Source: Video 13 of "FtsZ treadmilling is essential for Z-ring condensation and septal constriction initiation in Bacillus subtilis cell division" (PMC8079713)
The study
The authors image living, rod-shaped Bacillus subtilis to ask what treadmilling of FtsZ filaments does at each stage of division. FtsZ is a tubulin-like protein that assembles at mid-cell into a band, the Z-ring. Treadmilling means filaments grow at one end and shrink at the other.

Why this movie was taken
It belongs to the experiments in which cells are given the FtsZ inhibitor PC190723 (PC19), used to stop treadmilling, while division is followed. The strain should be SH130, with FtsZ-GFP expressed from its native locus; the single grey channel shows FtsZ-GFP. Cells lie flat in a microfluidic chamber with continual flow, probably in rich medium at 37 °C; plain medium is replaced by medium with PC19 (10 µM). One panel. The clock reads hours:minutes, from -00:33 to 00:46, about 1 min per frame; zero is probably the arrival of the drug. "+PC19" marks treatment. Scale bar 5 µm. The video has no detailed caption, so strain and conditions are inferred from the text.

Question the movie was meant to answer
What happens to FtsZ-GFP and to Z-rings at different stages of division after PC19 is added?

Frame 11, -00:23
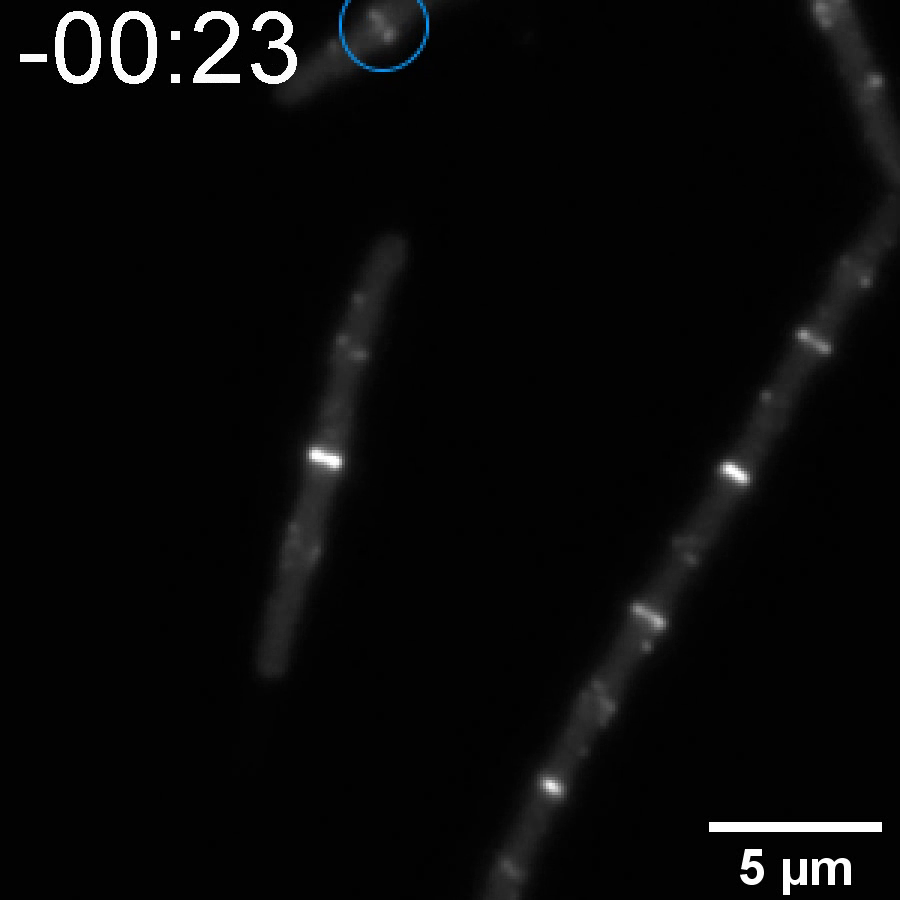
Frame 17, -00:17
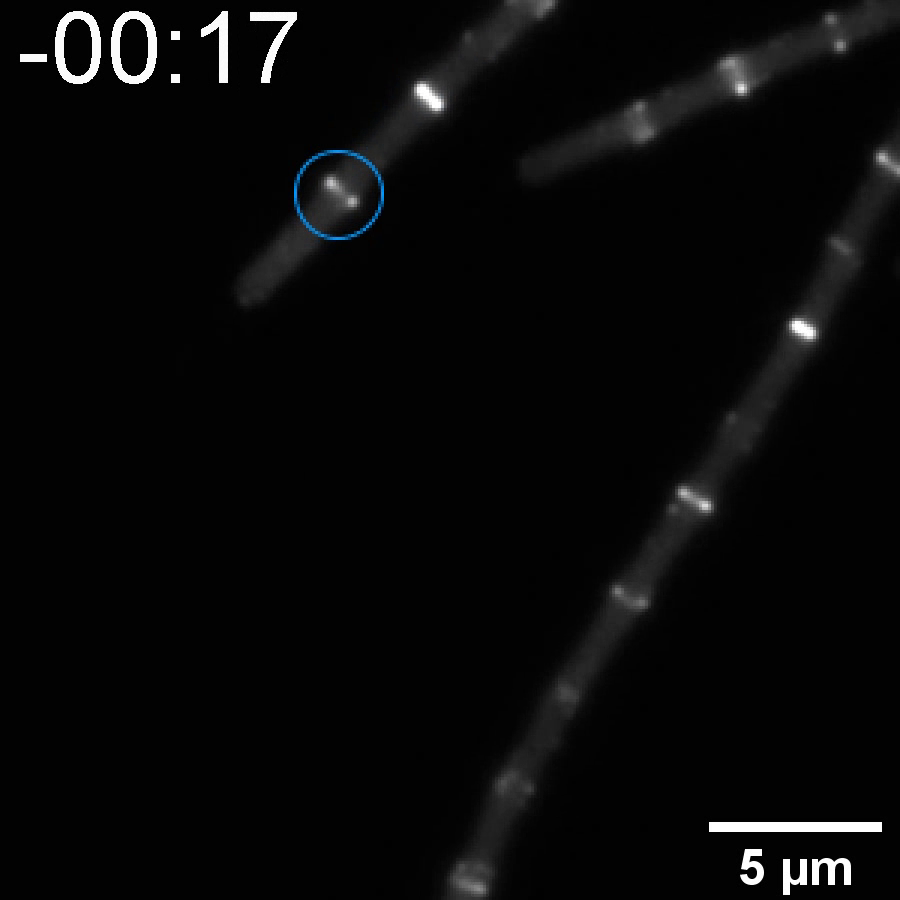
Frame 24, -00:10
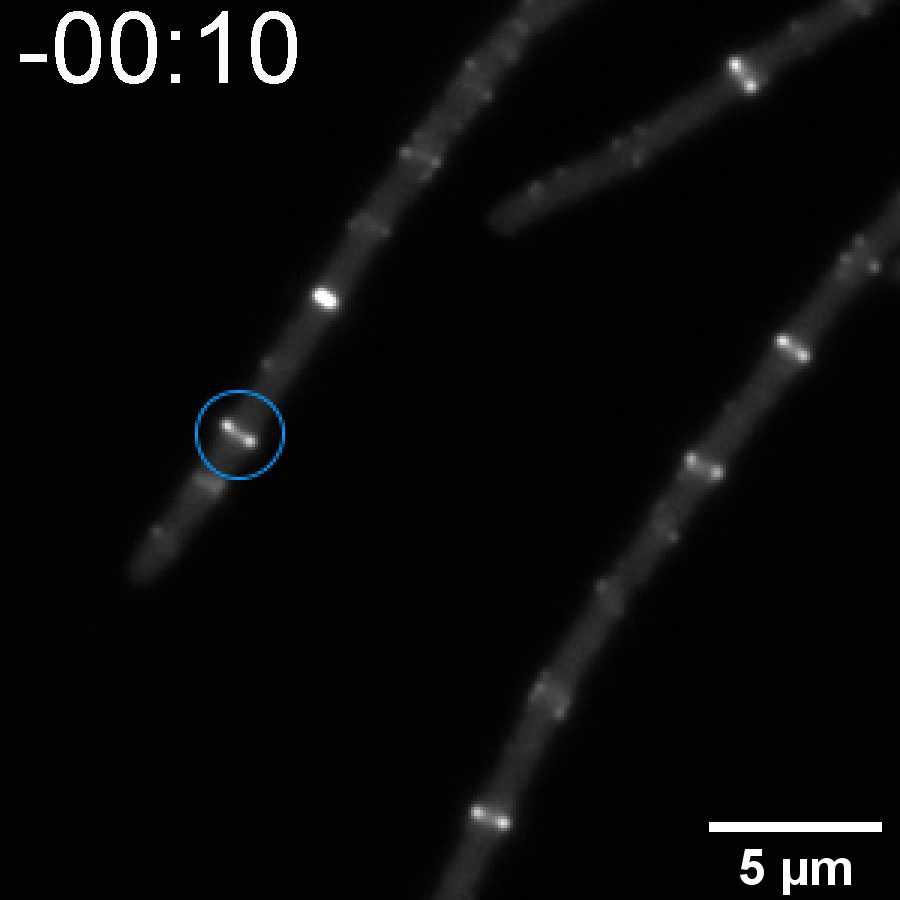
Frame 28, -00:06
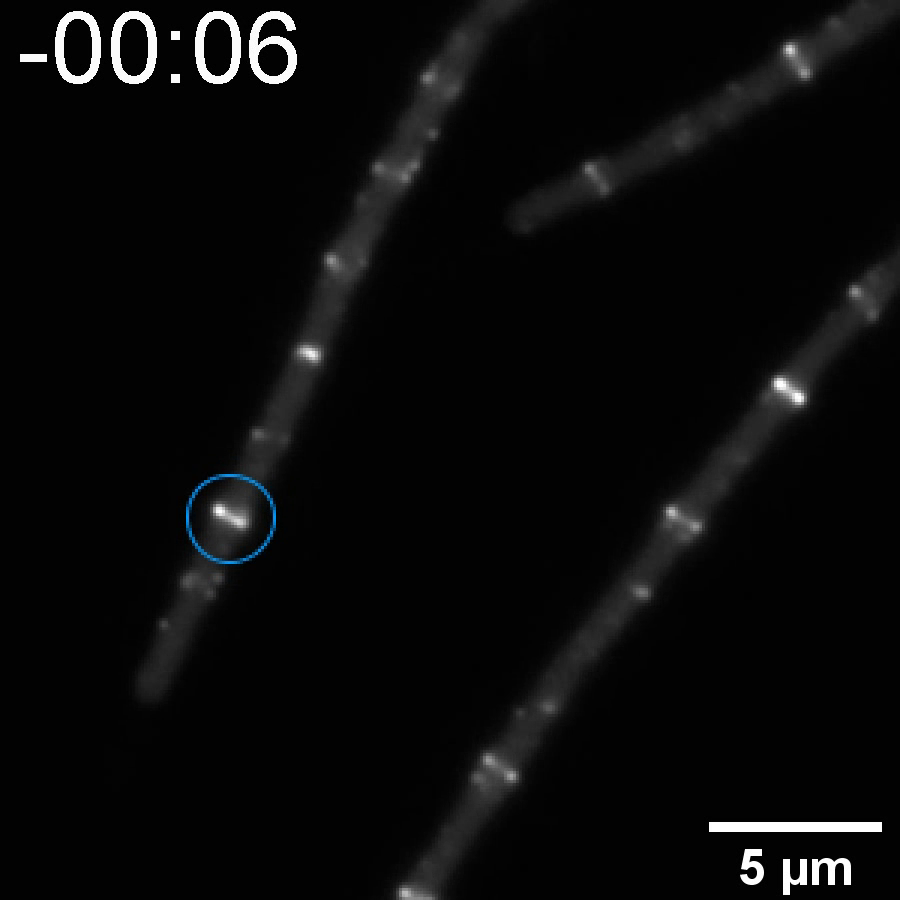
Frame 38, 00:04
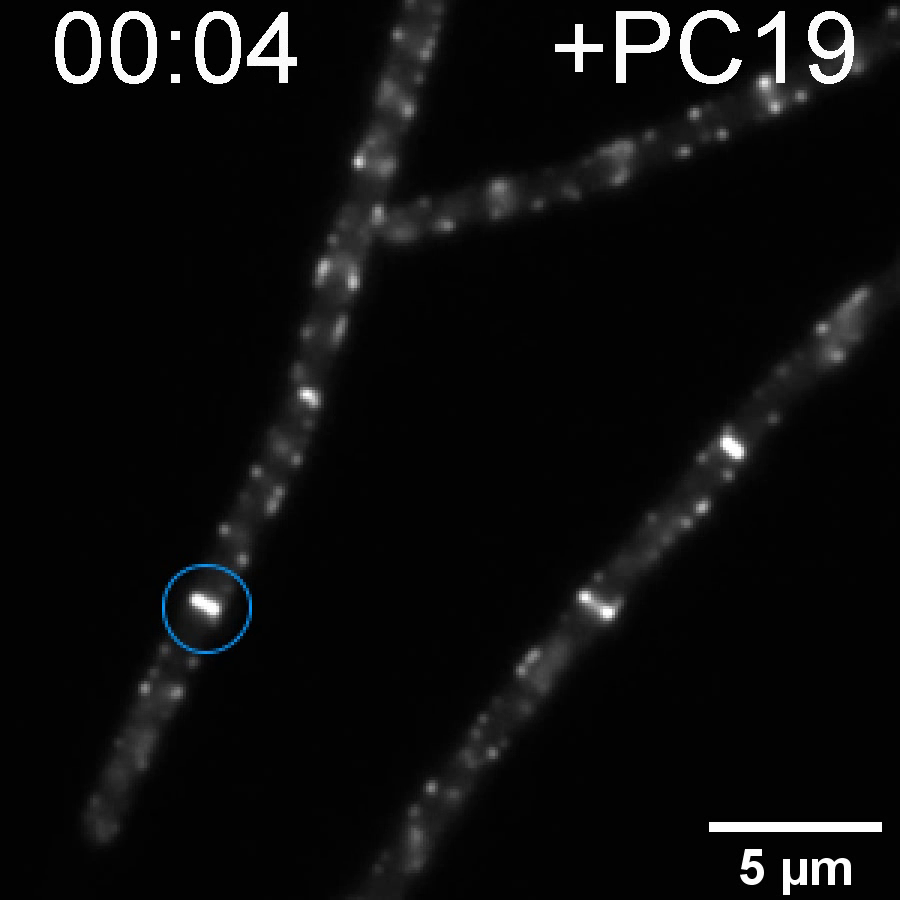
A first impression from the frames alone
FtsZ leaves the end stage of division slowly under PC19: terminal foci last for many minutes. Frames show: before the drug, a nearly closed chain ring fades to a dim focus within about 2 min, and the circled ring's neighbour dims from a bright spot to a remnant over about 5 min. Under PC19, the circled ring becomes a compact focus by 00:17 and is still compact at 00:26. The upper chain ring is a compact spot from 00:14 and is followed, dimming slowly, to about 00:36. Known: PC19 stabilises FtsZ polymers. Inference: treadmilling may be dispensable for narrowing but filament turnover may be needed to clear FtsZ at the end; alternatively the last part of septum closure is itself slowed. The notes stress that late rings continue, not that the final release looks prolonged.

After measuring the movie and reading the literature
Division machinery lingers at closing septa under PC19
In ten of ten drug-treated rings measured, the last dot of FtsZ stayed bright for longer (8 minutes or more) than in any of five untreated rings (3 to 6 minutes), and the wall-building enzyme PBP2B also lingered, so the last step of division seems drawn out as a whole; whether the septum itself closes late was not tested.

What could not be tested comes first: no membrane or wall label shows when a septum closes, and there is no time-matched DMSO time-lapse. The claim is about how long two proteins remain, not about closure.

A normally closing ring shrinks to a diffraction-limited dot and then empties quickly. In the main movie two untreated rings did so in 5 min each. Under PC19 the circled ring took at least 15 min and the upper chain ring 9. The observation is therefore real, though the upper ring cannot be followed safely to 00:36. Over three movies the dot outlasted all five untreated rings (3-6 min) in ten of ten treated rings (8-22 min; p=0.0025). One of the ten became compact just before drug. By fitted volume instead of peak brightness, one treated ring, C, falls within the untreated range.

The reader's first inference, that stabilised FtsZ cannot clear, is not favoured. PBP2B foci also lasted twice as long in Video 21: 7 against 3.5 min, 14 treated and 12 untreated rings. In two of two treated two-colour rings followed to the end, FtsZ did not outlast PBP2B. One of them had no lag between the proteins, so some retention is possible. PBP2B in the two-colour movie separates only weakly (2 and 7 against 9 and 13 min), and two of three Video 21 rings caught at drug arrival were not slow. On balance the whole end stage seems drawn out, by slow closure or by late dismantling.

One complication is specific to FtsZ. PC19 seeds foci everywhere, and two septa that had already emptied lit up again after the drug (B; P). Late dots are about as bright as the upper tenth of scattered foci. Some long FtsZ lifetimes may be new polymer on finished septa.

The paper already reports a 1.5-fold longer constriction under PC19, which may explain much of this. Fig. 3a shows a lingering dot and Fig. 4a stops near 300 nm; focus lifetime is not given. Supplementary Fig. 22 plots PBP2B intensity after drug by its legend, but its page was not viewed, so part may be plotted there. My earlier-narrowing times were not slower (6 against 6.5 min; 5 against 5). That disagrees with the paper's larger sample, so a selective effect on the last step is only a lead. FtsZ persistence after division is known in Min mutants (PMC7078482, abstract only). A membrane dye or D-amino-acid pulse with both proteins and a DMSO control would decide.

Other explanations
1) FtsZ-specific retention: stabilised polymers cannot clear though the septum closes on time (the reader's first inference). For: PC19 stabilises filaments; long low plateaus in A, C, X, Q; zero lag in t2. Against: PBP2B is prolonged too (14 vs 12 rings); FtsZ did not outlast PBP2B in 2 of 2 treated two-colour rings. As main cause about 14%; as a contribution plausible.
2) New drug-induced foci landing on finished septa. For: B and P relit after drug; late foci near the top of the scattered range; C loses most of its volume in a normal 4 min before its plateau. Against: descent from ring to focus is continuous in A, Q, U, I, X; PBP2B shows the delay with no such general foci. As main cause about 10%; a real contributor to late FtsZ plateaus.
3) Late disassembly of FtsZ and PBP2B together after on-time closure. For: fits all fluorescence data; narrowing not detectably slower here. Against: the paper measures slower constriction. About 12%.
4) Imaging or order artefact (saturation, display scaling, bleaching, flow change, colony age). For: treated rings are always later in the movie and no DMSO time-lapse was available; Video 21 has saturated pixels. Against: end points are relative to each ring; different labels agree; bleaching would shorten foci. About 4%.

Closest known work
PMC8079713 (source; the only paper opened): same data. Reports slower constriction under PC19 and shows a lingering focus in Fig. 3a. Left as new: the measured lifetime of the terminal focus, its two-fold lengthening for FtsZ and for PBP2B, and relighting of emptied septa in two rings.
Not opened, abstracts from searches only: PMC7078482, polar FtsZ rings persist indefinitely in B. subtilis without MinD; same in that FtsZ clearance after division can fail, differs in being a Min mutant without drug. PMC2844427, MinCDJ promotes divisome disassembly; mutants, no drug. PMC10994842, PBP2B processivity partly depends on treadmilling; a possible cause of slower synthesis, not about the last step. PMC5045927, cytological profile of FtsZ inhibitors.
Only two searches were made, so absence from print is weakly tested.

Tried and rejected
Complete loss of FtsZ as end point: rejected, since drug-induced foci appear on emptied septa (B, P). Following ring C to 00:36: identity not secure after about f55. Video 10 as a replicate: it overlaps Video 13. First Video 21 fit returned nothing and scattered-foci scripts failed; replaced by checks. Ring t3 after f67 in Video 20 is mislinked (fits become broad) and treated as censored. Truncation before drug: Video 21 rings compact by f25, straddlers included, give 3-7 min, no change. FtsZ-specific retention as sole cause: not favoured by PBP2B.

